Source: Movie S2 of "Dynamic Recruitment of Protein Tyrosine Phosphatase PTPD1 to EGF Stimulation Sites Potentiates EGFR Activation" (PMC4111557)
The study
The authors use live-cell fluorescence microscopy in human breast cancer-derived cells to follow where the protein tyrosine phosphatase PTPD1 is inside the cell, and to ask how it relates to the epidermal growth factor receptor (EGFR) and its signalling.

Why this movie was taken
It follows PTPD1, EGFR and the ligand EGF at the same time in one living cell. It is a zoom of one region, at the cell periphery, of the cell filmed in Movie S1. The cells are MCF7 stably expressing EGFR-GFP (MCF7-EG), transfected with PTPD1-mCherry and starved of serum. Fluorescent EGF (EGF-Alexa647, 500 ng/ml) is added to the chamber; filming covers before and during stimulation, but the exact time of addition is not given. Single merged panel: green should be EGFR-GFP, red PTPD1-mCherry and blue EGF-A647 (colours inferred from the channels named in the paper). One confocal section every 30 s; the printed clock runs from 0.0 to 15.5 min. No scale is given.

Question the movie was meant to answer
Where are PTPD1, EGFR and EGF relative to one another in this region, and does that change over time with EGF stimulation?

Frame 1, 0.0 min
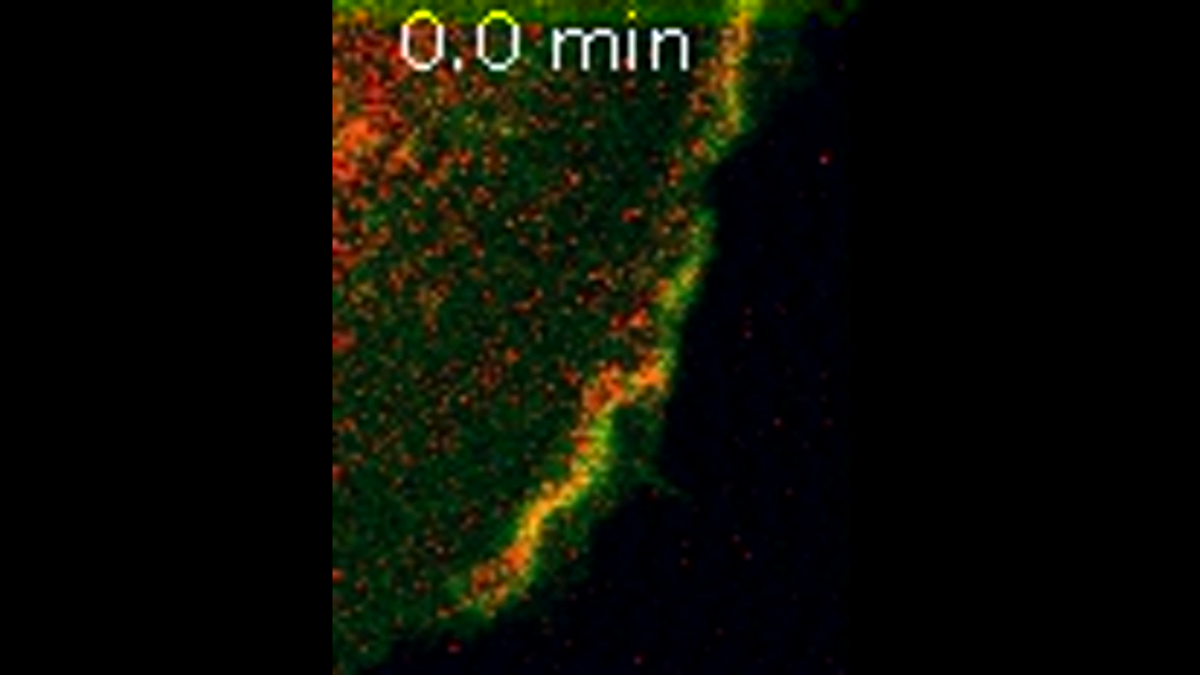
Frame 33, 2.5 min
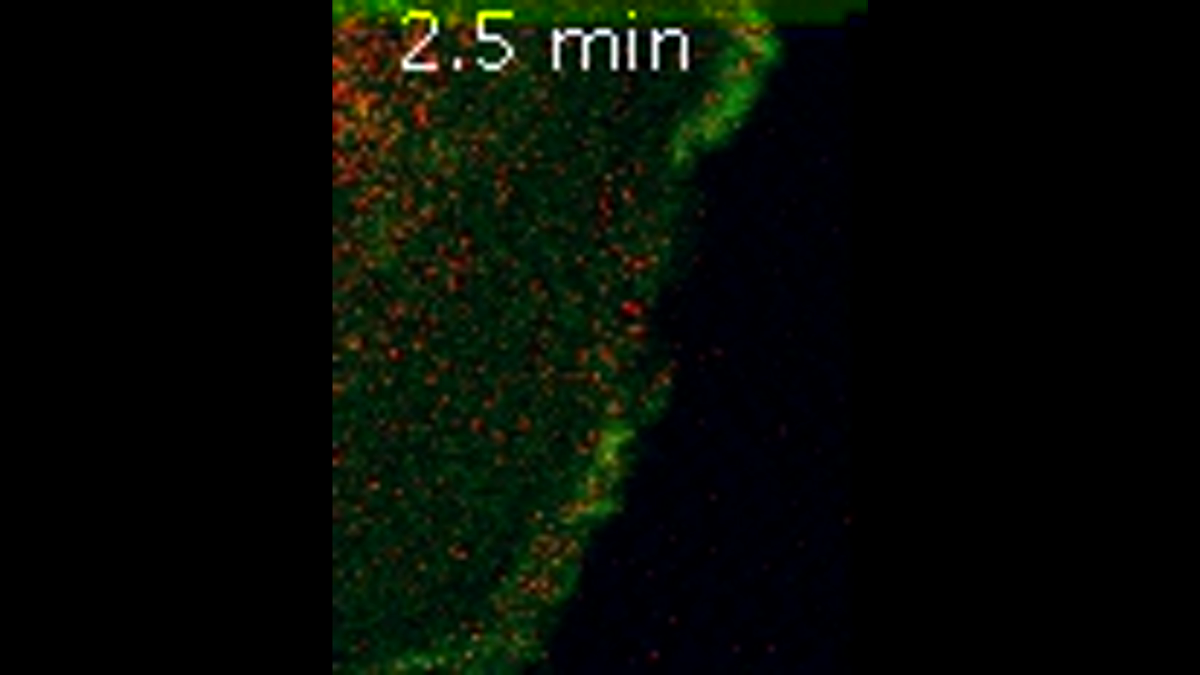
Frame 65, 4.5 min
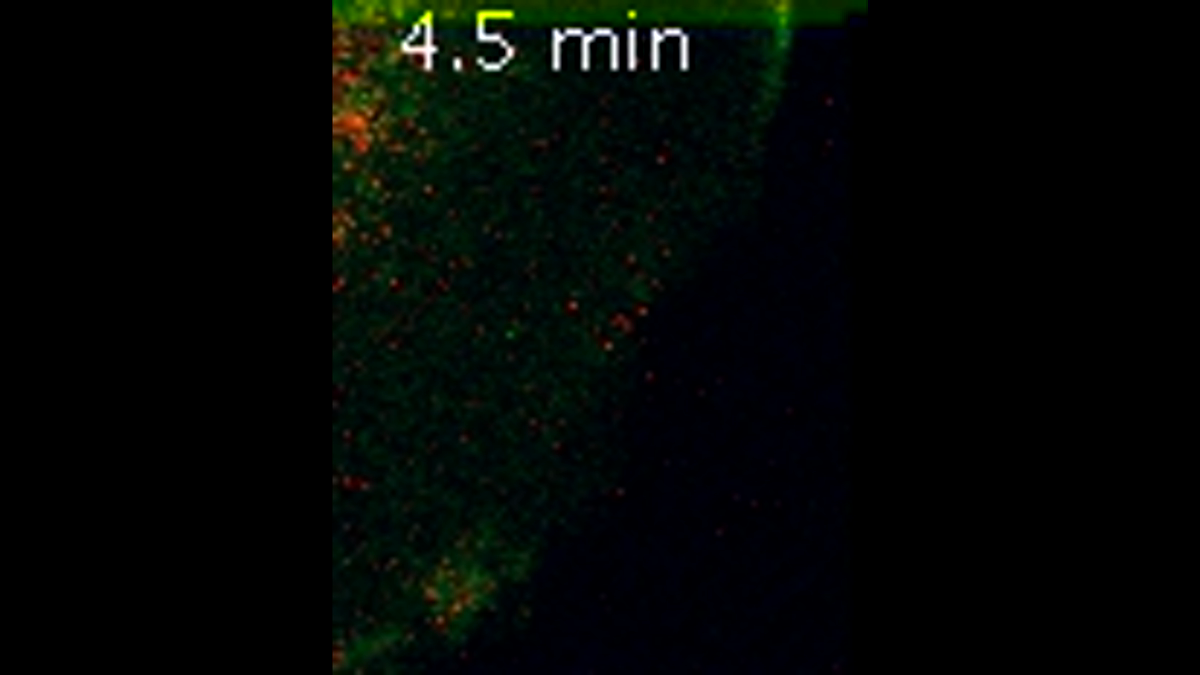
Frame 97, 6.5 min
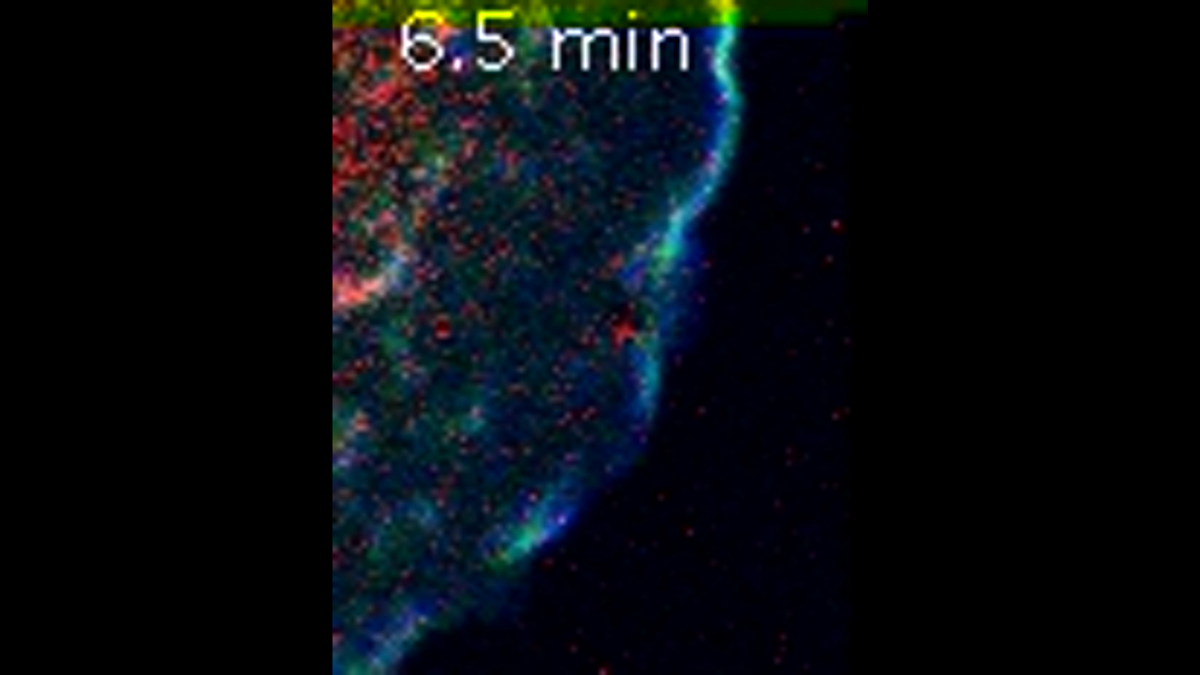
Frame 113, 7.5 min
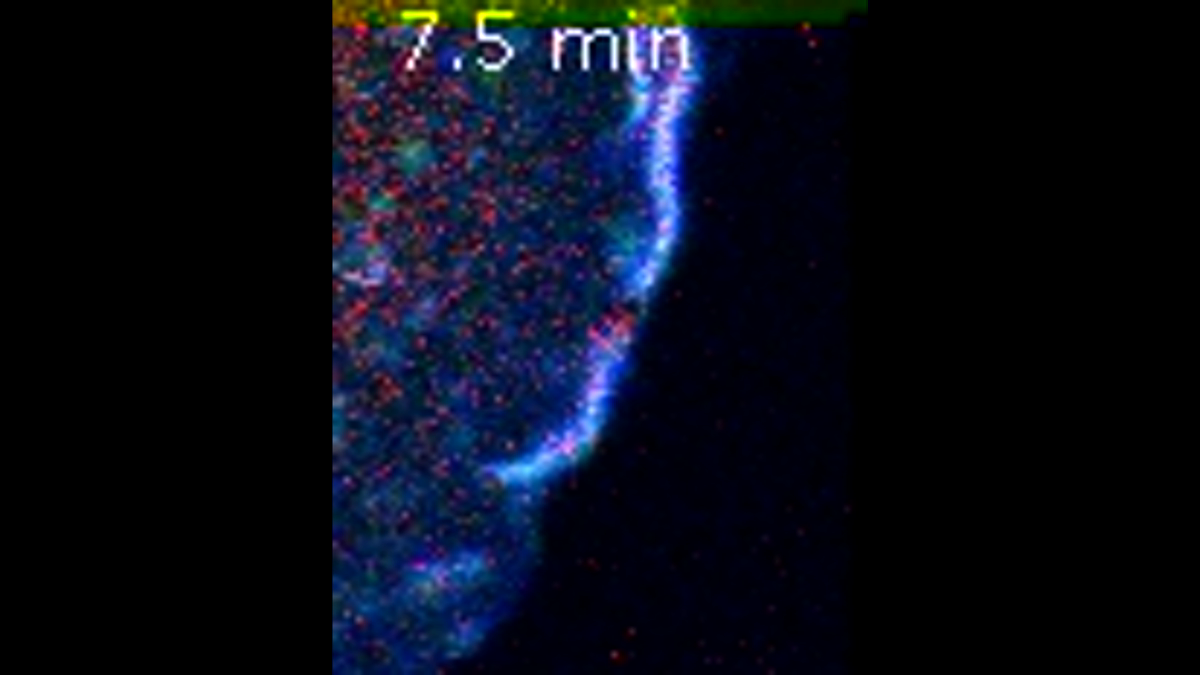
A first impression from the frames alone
A PTPD1 focus stays fixed for the whole movie while the border moves past it. Seen: a small PTPD1-rich spot sits at nearly the same place from the first frame (a patch is already there at 0.0 min) to 15.5 min. It dims at 1.5 and 4.0 min but does not move with the ruffles, the border or the ligand, and it is poor in EGFR and EGF. Established: PTPD1 has been linked in other work to actin, Src and FAK. Inference: it may be a substrate-anchored adhesion, a cortical actin node or a stable aggregate. It would then be a second PTPD1 pool, independent of receptor trafficking.

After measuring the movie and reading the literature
Fixed red spot: debris more likely than adhesion
One small red spot at the edge of one cell stays put for 15 minutes, but it does not fade as the tagged phosphatase around it does and similar fixed specks lie on bare glass, so it is more likely a fluorescent particle on the dish than a second pool of the phosphatase, although no decisive test exists in these films.

What is untested comes first: the movies hold no transmission image, adhesion marker, mCherry-alone control or bleaching of the spot. The cause below is inferred.

Seen: one red focus, in one cell, in one recording. It stays near the same point at 32 clock times (SD about 6 px, against 18-19 px for the border above and below) and stands out from other cell patches at 30 of 32. The dimming the reader noted is real. Late in the movie EGF is lower there than at any matched site; EGFR is not, and in Movie S1 no EGFR hole is measurable at the focus. The border reaches the spot and retracts beside it, but never clearly leaves it outside.

The proposed second PTPD1 pool is not supported. Movie S1, the wider view of the same recording, shows four comparable fixed bodies: a bright rod in a second cell and three faint specks on bare glass. The strongest evidence is fading. All five bodies, the focus included, keep their red contrast (0.87-1.14 of the start), while cytoplasmic PTPD1-mCherry falls to 0.49 and 0.42 in two of two cells. The paper's FRAP gives membrane exchange in 10-15 s, so an exchanging PTPD1 structure should have faded too. The focus also shares an early sideways drift with four of four bodies (rho 0.48-0.83), at the slope expected from the zoom.

Several measurements went the other way. Brightness follows only two of the four bodies. Co-motion vanishes after detrending and in the last third, and vertical drift does not match the rod significantly. The glass specks carry weak green, and one gains blue, so they may be different material from the focus. Rod and speck brightness partly follow the red background. Drift and focus cannot separate a particle from any structure anchored to the glass.

A particle on the dish is therefore my best reading at about 70%, with an adhesion or actin node at 13% and an aggregate at 12%. The source paper shows the notch in Fig 3b without comment, and its Discussion already cites PTPD1 in adhesion plaques of fibroblasts, as does PMC10901363 through Carlucci 2008 (original not opened). Even the adhesion reading would thus be a known kind. The practical point is small: this spot should be masked before PTPD1/EGFR ratios are measured in this region.

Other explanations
1. Insoluble PTPD1-mCherry aggregate in the cell, about 12%. For: red, non-exchanging, a single spot. Against: should move with the cell edge unless anchored; mCherry itself should bleach in place (inference); fixed specks also lie off cells.

2. Substrate adhesion or cortical actin node, about 13%. For: fibronectin-coated glass; the source's Discussion says PTPD1 has been seen at actin filaments and adhesion plaques in primary fibroblasts; it would share glass drift and focus; FRAP leaves an immobile fraction. Against: no fading over 15 min; 1 spot only along this margin; adhesions usually come in groups (established knowledge). No marker, so not excluded.

3. Noise, hot pixel or codec artefact, under 3%. Against: present in two separately exported movies, drifts, and the matching hole is in the grey EGF and EGFR panels of Fig 3b.

4. Red seen only because green and blue are low there: rejected as sole cause; late raw red is 75 vs 10 in the surround.

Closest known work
PMC4111557 (opened; nearest): the same recording. Same: PTPD1 at the cell margin, the hole visible but unremarked in Fig 3b, an immobile fraction in FRAP, and adhesion plaques cited from earlier work. Differs: reports transient PTPD1 in ruffles and no fixed focus.

PMC10901363 (opened, passages): its introduction cites Carlucci 2008 (J Biol Chem 283:10919) for PTPD1 in a complex with actin, Src and FAK at focal adhesion sites. Differs: a structural study. Carlucci itself was not found in the searches and not opened.

What is left as new: only the description of one fixed red spot in one cell. A substrate-linked PTPD1 pool is already in print. The debris search found no matching paper.

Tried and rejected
Hot pixel or codec artefact: rejected; it drifts and is in both exports.
Red visible only through lack of green and blue: rejected.
Co-jitter with glass bodies: tested, none after detrending or in the late third.
Brightness coupling: holds for 2 of 4 bodies, fails for rod and speck 2; for specks 1 and 3 it drops to 0.41 and 0.38 without 3.5-5 min.
'Red-only' glass specks: dropped, since they carry weak green and one gains blue.
EGFR hole at the focus: present late in Movie S2, not supported by matched sites or Movie S1.

